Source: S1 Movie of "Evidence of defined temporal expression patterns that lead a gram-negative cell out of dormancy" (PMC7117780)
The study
The authors work with wild-type Rhodospirillum centenum, a photosynthetic Gram-negative bacterium that can form dormant, desiccation-resistant cysts. Cysts are round, non-flagellated cells, in clusters enclosed by a thick exopolysaccharide coat (the exine). The authors transfer cysts to nutrient-rich medium to induce germination, follow them by microscopy, and measure gene expression over time by RNA-seq.

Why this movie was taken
It is the live-imaging part of the study, to follow the morphology of cysts after induction. Cysts from a 60±5 h colony on cyst-inducing plates were put on a 1% CENS (nutrient-rich) agarose pad under a sealed coverslip at 37°C. Phase contrast, 60X oil objective, no fluorescent marker. One field, shown as a small grey rectangle inside a black border. One image every 5 min; the printed clock runs from 0 to 480 min. No scale bar is visible in the first and last frames.

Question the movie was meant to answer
What visible changes, if any, do the cysts and their coat undergo after transfer to nutrient-rich medium, and when?

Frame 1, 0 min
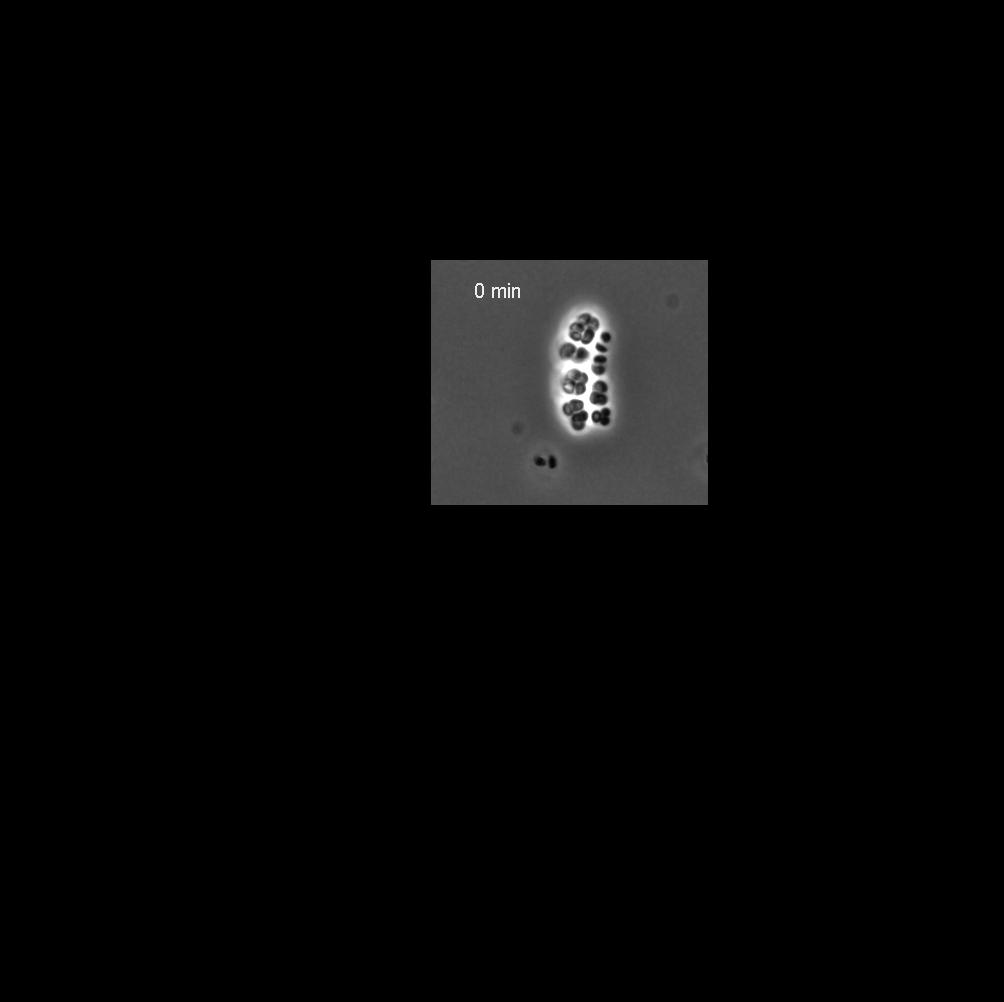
Rhodospirillum centenum survives starvation and drying by rounding up into dormant cysts, which lose their flagella and become enclosed in groups within the exine, a thick exopolysaccharide coat. Vegetative cells of this species are known to be elongated, curved and flagellated, so leaving dormancy should require the cell to restart metabolism, rebuild its elongated wall and somehow get free of the coat. The nutrient-rich pad now supplies food, but perhaps not the trigger: in other work these cysts stayed dormant in complete medium in the dark and germinated only when light excited their photosystem [PMC8092318]. If so, the microscope lamp may be the real signal here, which this movie cannot test. It asks whether, when and in what order cell shape and coat change.

At 0 min the cells still look dormant: round to oval, in tight groups of up to about five along one side and singly, paired or tripled as smaller, darker cysts along the other, with no elongated or curved cell among them. The grouping probably reflects divisions whose daughters stayed together during encystment. A bright zone fills the spaces between groups and surrounds the whole cluster, as expected for exine, although phase halo adds to it and hides the coat's true edge. Some cells hold pale interior patches, possibly the polyhydroxybutyrate granules known from cysts of this species, but overlapping cells could look similar. Two short, dark cells lie outside the cluster with little bright surround; they may be poorly coated or not fully encysted. Viability and flagella cannot be judged from this frame.

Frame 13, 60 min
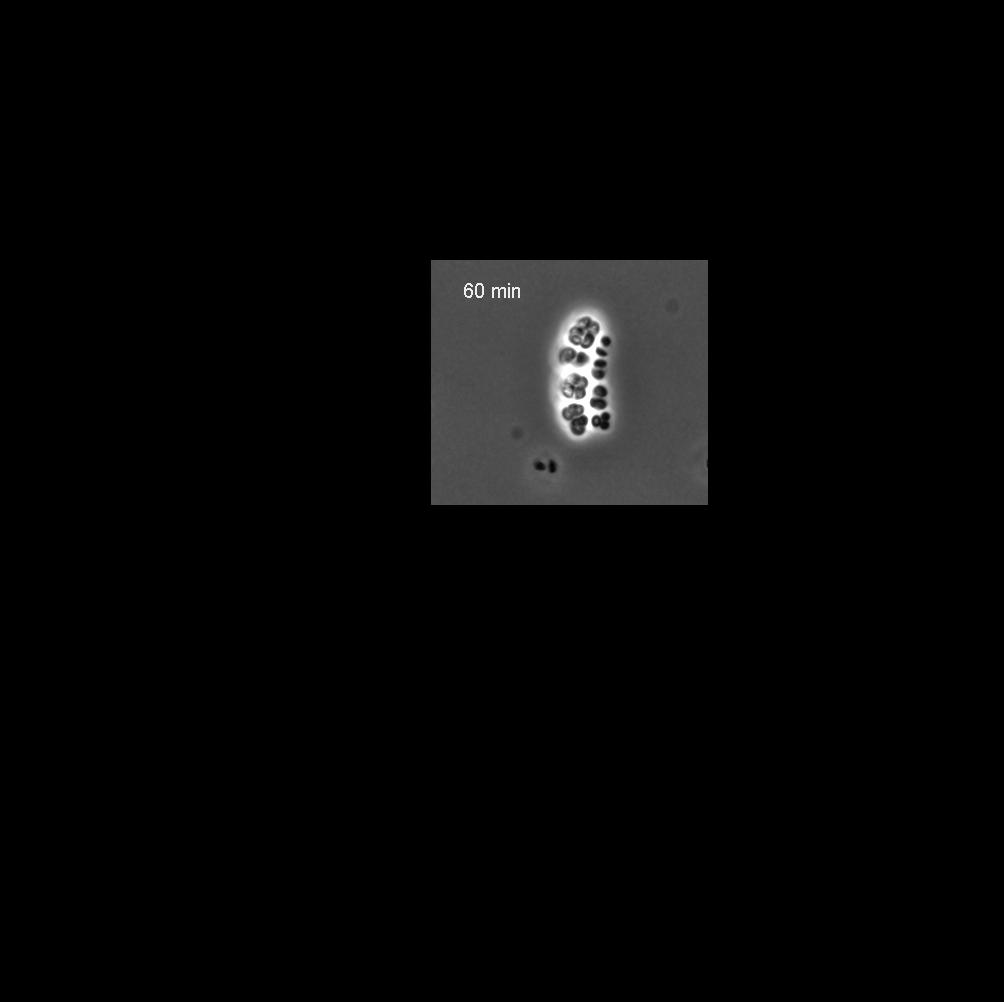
The cysts have not grown out after an hour, but some are already changing inside. Every cell keeps its round or oval outline and its place in its group, none elongates, divides or moves out, and the bright zone around the cluster neither opens nor retreats; the cluster's length changes by no more than about 2%, at the limit of what can be trusted. Within that quiet outline the middle group and the large cyst of the neighbouring pair pale slowly, with slightly less dark material and crisper internal borders. The small dark cysts and the two outlying cells keep their darkness, so a uniform focus change is unlikely, though local lifting of the larger groups could contribute. The whole field drifts together, so that shift is not motility.

Paling could mean that the cells are taking up water or rearranging storage granules as they begin to wake. They are probably also taking up nutrients, restarting energy metabolism and making new RNA and protein, none of which phase contrast would reveal. *Bacillus* endospores turn from phase-bright to dark within minutes as their core rehydrates; these cysts were already dark, so no such signal is expected. The two outlying cells fail to grow, so having little visible coat has not given them a head start; they may be dormant or dead.

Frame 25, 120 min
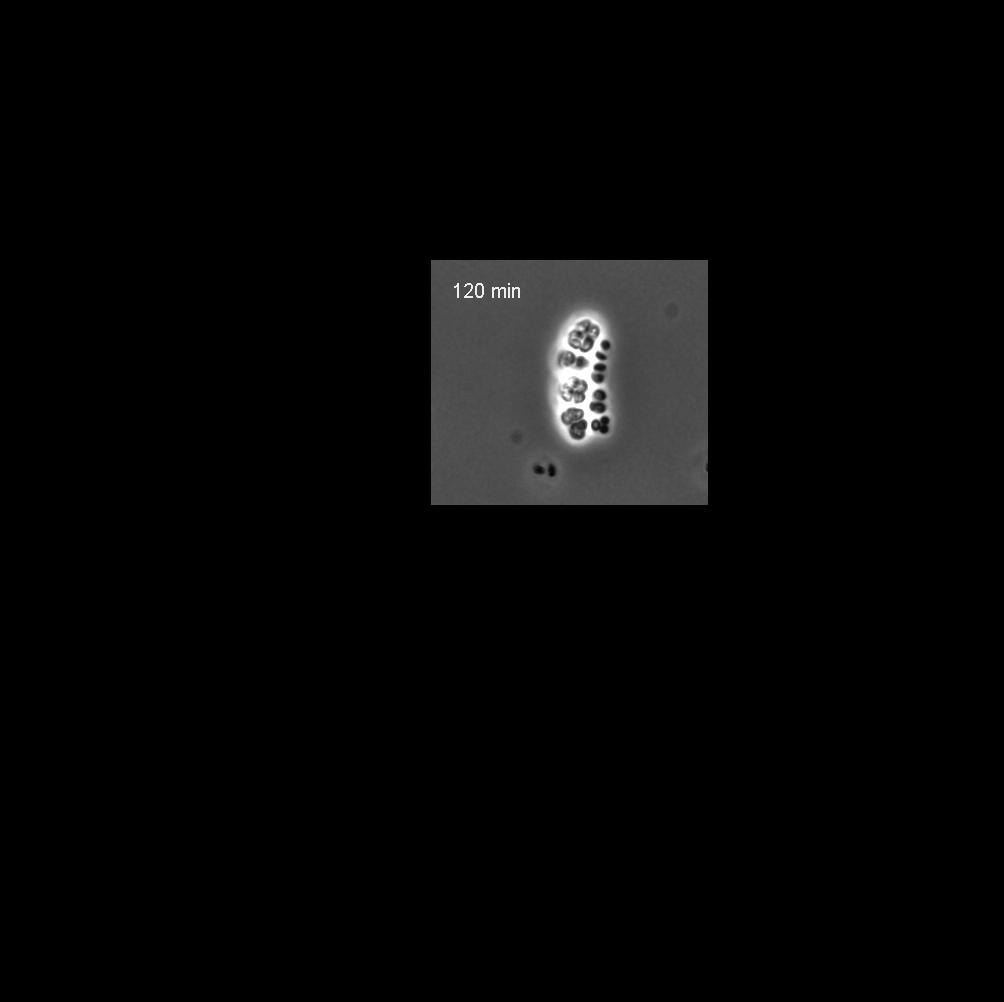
The cysts are still held in the coat after two hours, with no outgrowth: none has elongated, divided or left its group. The paling that began in the first hour continues steadily and spreads. In the middle group, bright patches break up the dark cell bodies, the large cyst of the pair becomes mottled, and the uppermost group has also lightened. The small dark cysts along the opposite flank and the two outlying cells change little, which argues against a focus drift across the whole field.

A slight swelling accompanies the paling. The cluster is now about 3–4% longer than at the start, and its margin has edged outward beside the pair and the lowest group while the flank with the small cysts has not expanded. The brighter halo may exaggerate this, but the lowest group's own dark border shifts the same way, so slow growth or water uptake is probably under way. Rearranged storage granules or cells sliding over one another in overlapping layers could also contribute to the mottling. The coat shows no opening and appears to give slightly. Any early gene expression and wall synthesis is proceeding out of sight of phase contrast.

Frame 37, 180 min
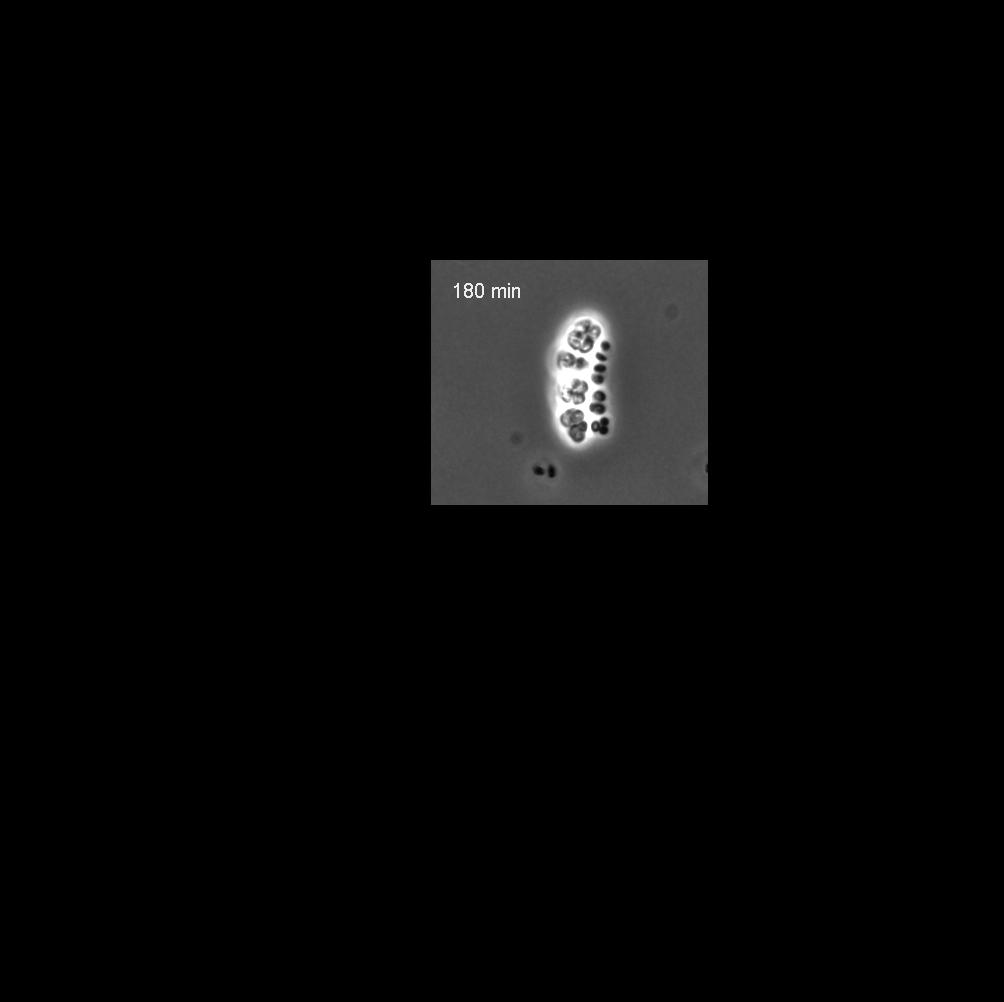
The larger cyst groups are swelling slowly while remaining enclosed, with still no elongation, division or escape at three hours. The cluster is now about 7% longer than at the start. Its margin has moved outward beside the pair and the lowest group, less beside the middle group, and not at all along the flank of small cysts. In the middle group, the cells on the outer side pale until their borders almost merge with the bright zone. The lowest group also lightens, and its two upper cells become easier to tell apart.

The small cysts on the opposite flank stay dark and sharp, and the two outlying cells keep their size, so neither field drift nor a uniform focus change explains the swelling; local lifting could still add to the paling. Water uptake, use of storage granules and early growth pressing the cells into new positions are all plausible, and the slow, continuous rate fits growth better than a single burst of water uptake. The coat shows no clear opening, so it is probably yielding as the groups enlarge rather than dissolving. The two outlying cells remain inactive in appearance.

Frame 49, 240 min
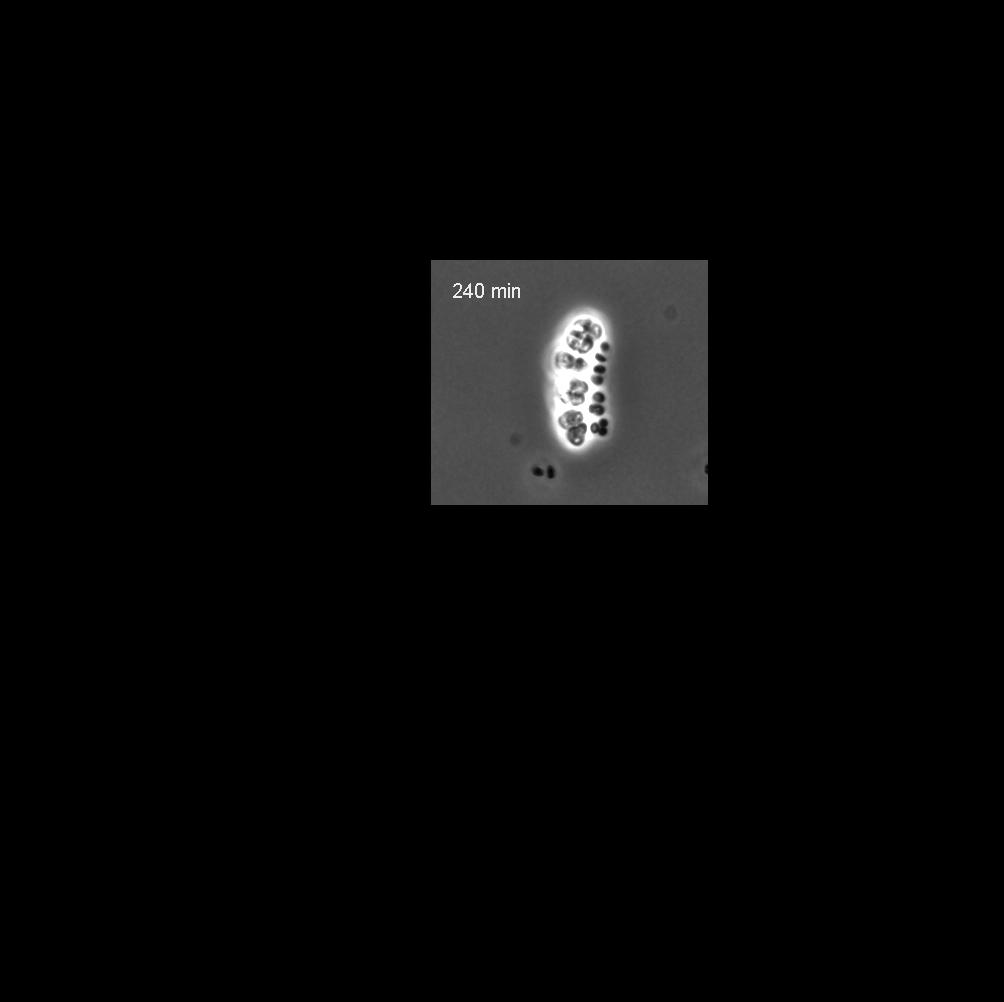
The larger cysts keep expanding inside the coat, while the rest of the cluster stays quiet. The lowest group extends toward the cluster's end, its lower cell enlarging gradually and gaining a bright interior spot. The uppermost group and the large cyst of the pair also push outward, and the cluster is now roughly 10–12% longer than at the start. Because the small cysts nearly keep their size and spacing and the outlying cells do not enlarge, neither a field shift nor a change of magnification can explain this.

Slow expansion over hours fits renewed wall synthesis and growth better than a quick uptake of water, though both may contribute. The bright margin moves out with the swelling groups and shows no gap, so the exine probably stretches before it opens. In the middle group, the outer cell almost disappears into the bright zone; it may have been lifted out of focus or have lost dense contents. No cell has become a curved rod or escaped, and the two outlying cells remain unchanged.

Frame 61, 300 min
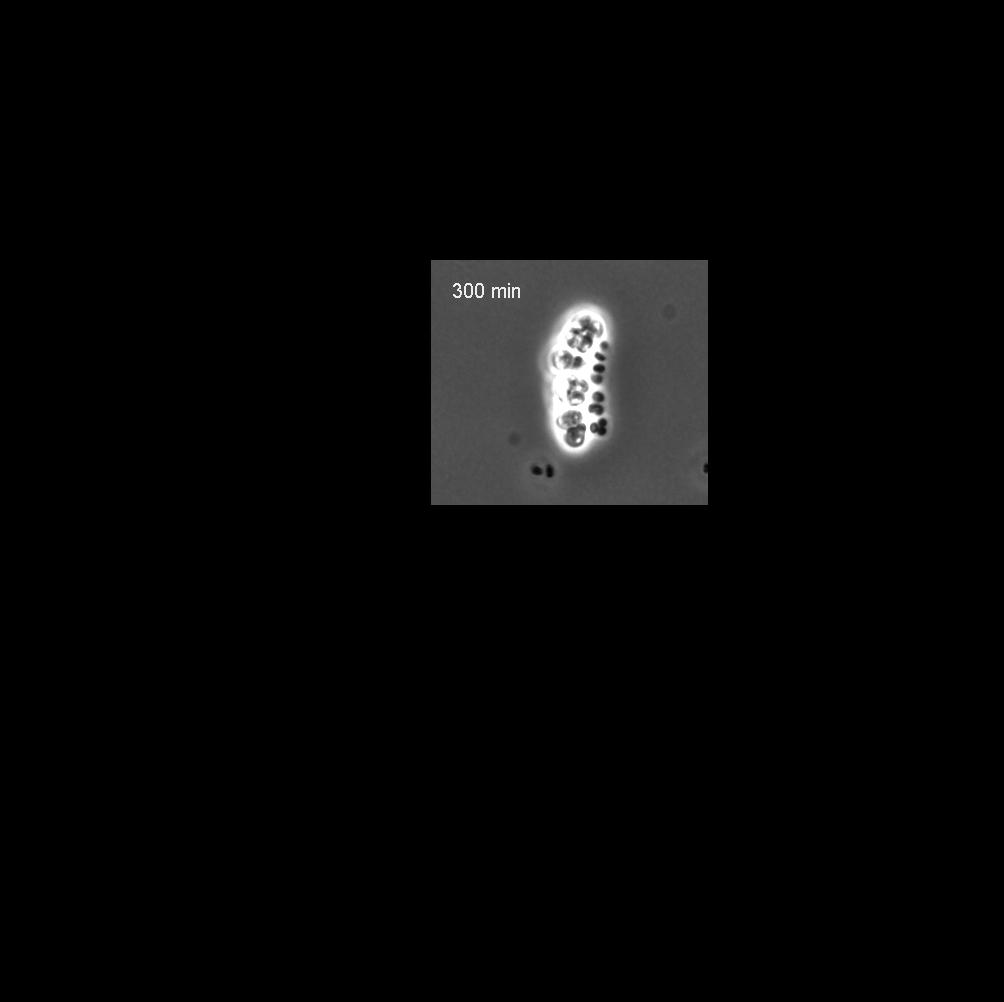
The larger cysts keep expanding inside the coat, and they swell as rounded bodies rather than drawing out into curved rods. The lowest cell gradually fills out from a pear shape to a broader, rounder one. The uppermost group spreads toward the cluster's end, while the large cyst of the pair pushes outward and gains a bright interior and a pale outer rim, most clearly after about 270 min. These shifts exceed the slight drift shared with the two outlying cells. Growth is probably adding wall all round, before any elongated shape is established, although hidden divisions could also enlarge a stacked group.

The exine seems to be yielding locally: its margin bulges around the pair and dips between the pair and the middle group, but no gap is visible. The middle group pales further, perhaps because the cells are thickening or rising out of focus. The small cysts barely change, so germination looks unsynchronized even within one cluster.

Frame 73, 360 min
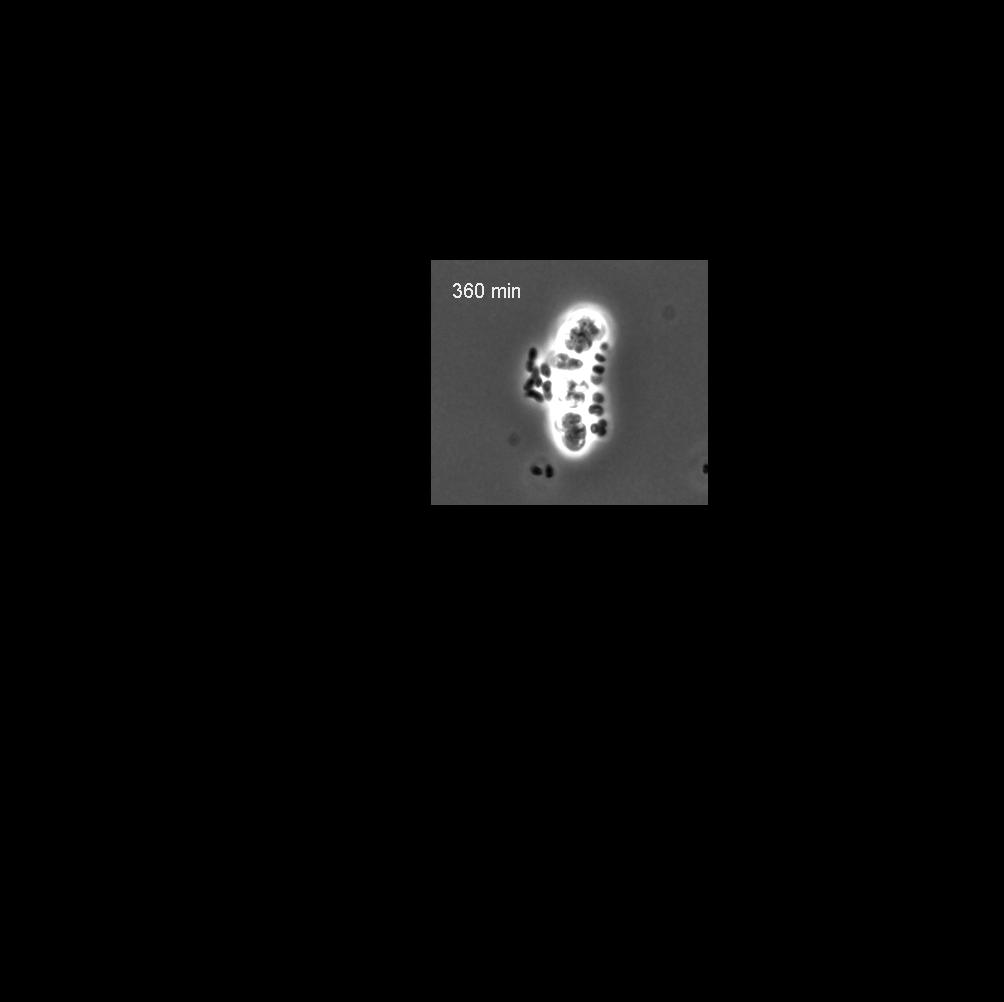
The first free vegetative cells appear, and one compartment of the coat gives way suddenly after hours of slow swelling. At 355 min a single dark rod, pinched in the middle as if dividing or two cells end to end, lies outside the uppermost group, while every compartment still looks closed. Five minutes later about eight to ten short rods lie in a clump beside the pair. The pair's bulging margin has vanished and its large rounded body has shrunk to a small elongated remnant, so that compartment, opening between 355 and 360 min, is the likeliest source of the clump. The first rod's origin is less clear: it may have slipped through an unseen gap, or come from germinating cysts outside the field.

So many cells cannot fit my reading at 300 min of a single cyst swelling all round; the rounded bodies are probably packets of cells growing and dividing inside the coat. The uppermost and lowest groups support this, gradually resolving into many smaller dark units.

Crowding probably stretched the exine until it split locally, perhaps helped by enzymes that weaken it; the rest of the bright margin stays intact. The first rod is gone from its place at 360 min, and a similar one sits in the clump about one and a half of its lengths away, so free cells may already move, by flagella or carried in the fluid film. The small cysts and outliers still do not grow.

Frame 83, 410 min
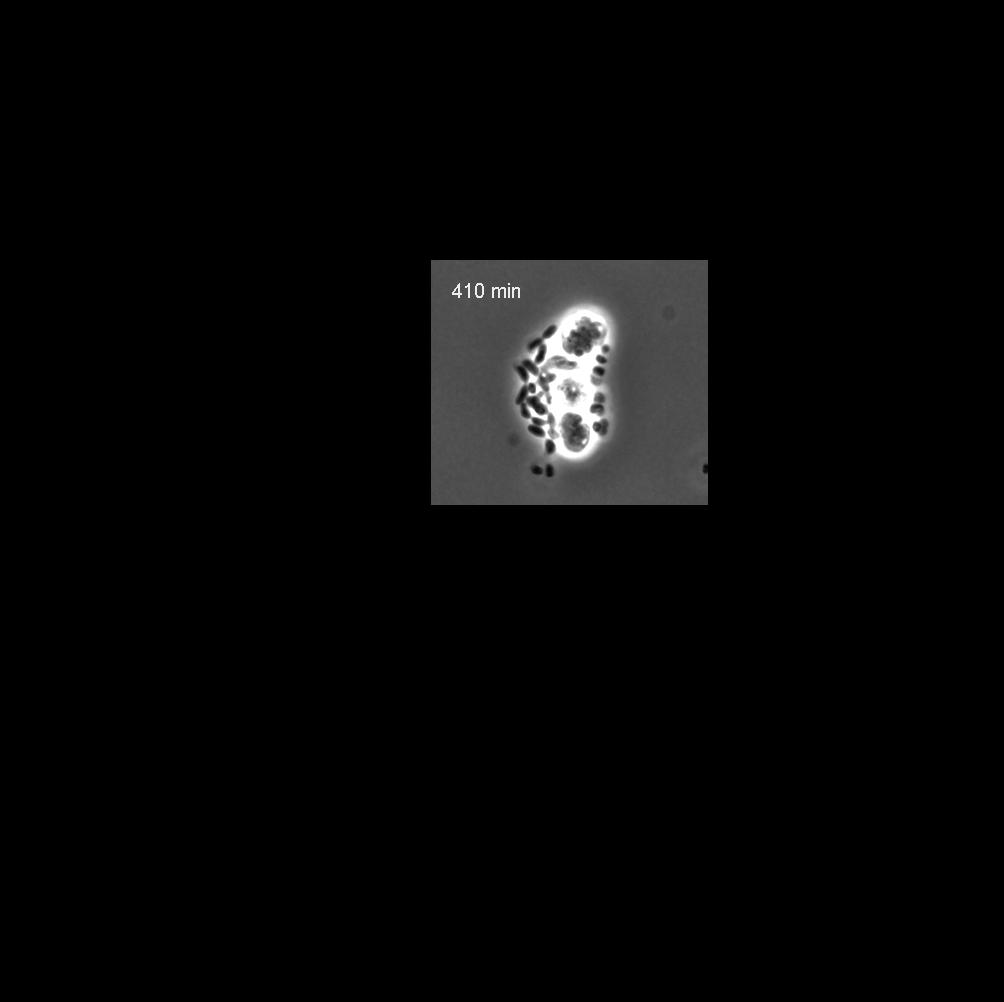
More vegetative cells appear outside the coat in a second step, and those already out spread along its broken flank instead of dispersing. The first clump opens into a line by 370 min. Between 385 and 390 min the number of dark rods outside rises from about eight to about thirteen, too fast for division alone, and a string of paler cells appears between them and the middle group. Their source is not clear. The pair's remnant is still in place, the uppermost and lowest groups are enlarging, and the middle group changes form only afterwards, from about 395 min. Cells hidden above or below the focal plane, or arrivals from outside the field, could supply them.

The rods stay in contact with the flank, and bright material fills the gaps among them. Leftover exine or a film of liquid may be holding them, although merging halos would look similar. Their shifts could be pushing or weak motility; no cell is seen to swim away, though at five-minute intervals a fast swimmer would not be followed.

The uppermost and lowest groups enlarge within intact margins, the uppermost now packed with small rounded units and about 15% larger in outline than at 380 min, as expected if cells multiply before their compartment opens. The small cysts and outliers still show no outgrowth.

